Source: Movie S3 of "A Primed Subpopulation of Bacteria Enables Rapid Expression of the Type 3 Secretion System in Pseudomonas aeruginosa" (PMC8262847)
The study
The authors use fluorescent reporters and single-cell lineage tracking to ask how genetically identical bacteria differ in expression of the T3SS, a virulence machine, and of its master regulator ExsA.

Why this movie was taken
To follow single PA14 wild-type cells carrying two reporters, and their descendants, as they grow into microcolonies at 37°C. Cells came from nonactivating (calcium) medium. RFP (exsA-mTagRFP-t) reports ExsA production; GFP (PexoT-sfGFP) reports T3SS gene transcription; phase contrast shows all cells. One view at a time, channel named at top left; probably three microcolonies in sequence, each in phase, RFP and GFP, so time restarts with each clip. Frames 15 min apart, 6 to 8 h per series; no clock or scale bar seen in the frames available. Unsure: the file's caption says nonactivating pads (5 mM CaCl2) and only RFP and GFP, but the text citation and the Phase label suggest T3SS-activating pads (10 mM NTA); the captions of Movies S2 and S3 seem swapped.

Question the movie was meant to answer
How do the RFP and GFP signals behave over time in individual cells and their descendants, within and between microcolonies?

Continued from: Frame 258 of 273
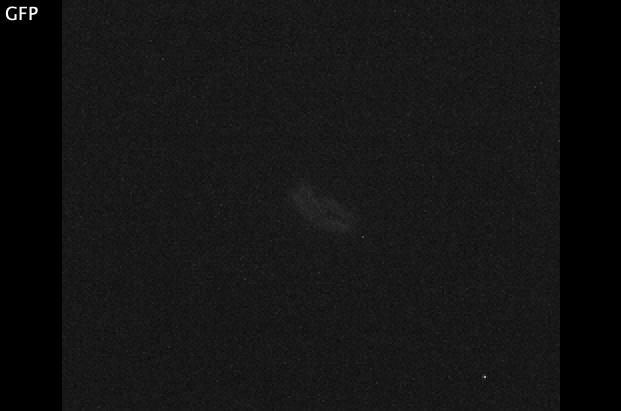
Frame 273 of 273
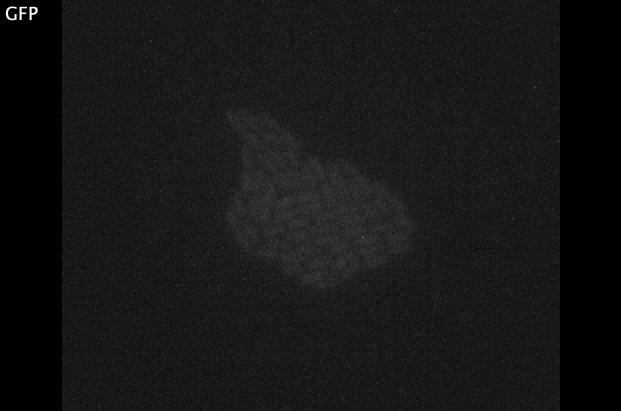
The third family holds T3SS transcription near its floor to the end, so the quiet start was not simply the second family's short delay. Over 3.75 hours it grows from about four to roughly 80 cells, which would dilute stable reporter about 20-fold, yet PexoT glow per cell drifts up by about 40%. Cells of the same strain on a calcium pad, in a companion movie, show the same level and the same slow drift, so this looks like the unactivated floor: leaky transcription or renewed autofluorescence, plus crowding. The curved file that gained exsA signal has no clear bright counterpart. It may have only just begun making ExsA, or ExsD may still hold that ExsA inactive; on the calcium pad, a file of cells bright for exsA likewise stayed at the PexoT floor.

The first two families brightened many-fold within their own series by this age, a difference display scaling alone cannot create, and the flat signal here rules out pyoverdine as the cause of the first family's rise. With ExsA low as well, autoregulation probably never engaged in most cells here, and relatives apparently inherited that state. The movie therefore shows strong resemblance among kin, with occasional splits, and larger differences between families. Later switching cannot be excluded.

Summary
ExsA activates T3SS promoters, including its own operon's. From other work, ExsD inhibits ExsA while calcium blocks secretion, and ExsE export frees it. Here, calcium-grown founders grew into dividing families, most likely on a calcium-chelating pad.

The first family, two founders at the start, doubled about every 72 minutes, more slowly later, reaching 180–200 cells by 8 h. Its founders already carried a definite exsA signal, about three times the third founder's. ExsA reporter rose at once and PexoT reporter from about 30 minutes; both then climbed in parallel in every visible lineage.

The second grew from one cell to roughly 200 or slightly more in 8 h. One founder sister's line led in both reporters by about 3 h; part of the other followed later, while a living quarter of the colony stayed near off.

The third reached about 80 cells in 6 h with PexoT at the unactivated floor; a few cells may have begun making ExsA at the very end. Accumulation despite dilution shows continued synthesis. Autoregulation, engaged at different times or not at all, with ExsA inherited through shared cytoplasm, would explain these patterns.

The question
The movie answers largely. Kin usually share reporter levels over several generations, and families differ strongly: the first is on throughout (frames 66, 97), the second mixed (145–165, 178–198), the third near off (248, 273). ExsA production and PexoT output broadly agree, including the second family's leading lineage and its dark quarter. Within-family differences range from modest brightness variation to that near-off sublineage, so inheritance biases state without fixing it.

The third family's PexoT glow matches that of calcium-pad cells in a companion movie, so the first family's roughly 15-fold rise is real. The first and third series share the same background steps, so they are probably one run. Three families cannot give switching rates, lineages were inferred mostly by position, and absolute levels in the second family, probably another run, are less comparable. Late saturation hides variation in the first.

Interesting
1. *A near-off quarter inside an on family.* The dark gap between arm and tail is full of cells in phase contrast (frames 127, 160, 193) and keeps about 26–30% of the colony's area from about 3.75 to 8 h. One of four granddaughters probably fell below the level needed for autoregulation. Fairly sure of the state, moderately of the pedigree; track every division, and repeat with the exsA autoregulatory promoter site mutated.

2. *The on family's founders may have been primed.* They started with about three times the third founder's exsA signal at the same PexoT floor. Other work finds ExsA-positive cells in calcium medium that respond quickly when activated (PMC13251382). Moderate confidence from two families; measure exsA signal in many founders and ask whether it predicts family fate.

3. *Growth cost is not simple here.* The first, all-on family grew slowest (about 72 minutes against 55–62 early on), yet the mostly-on second family grew as fast as the off third, and its dark quarter did not outgrow lit kin. Low confidence; compare elongation rates of on and off sisters in one colony, and in an exsA deletion.

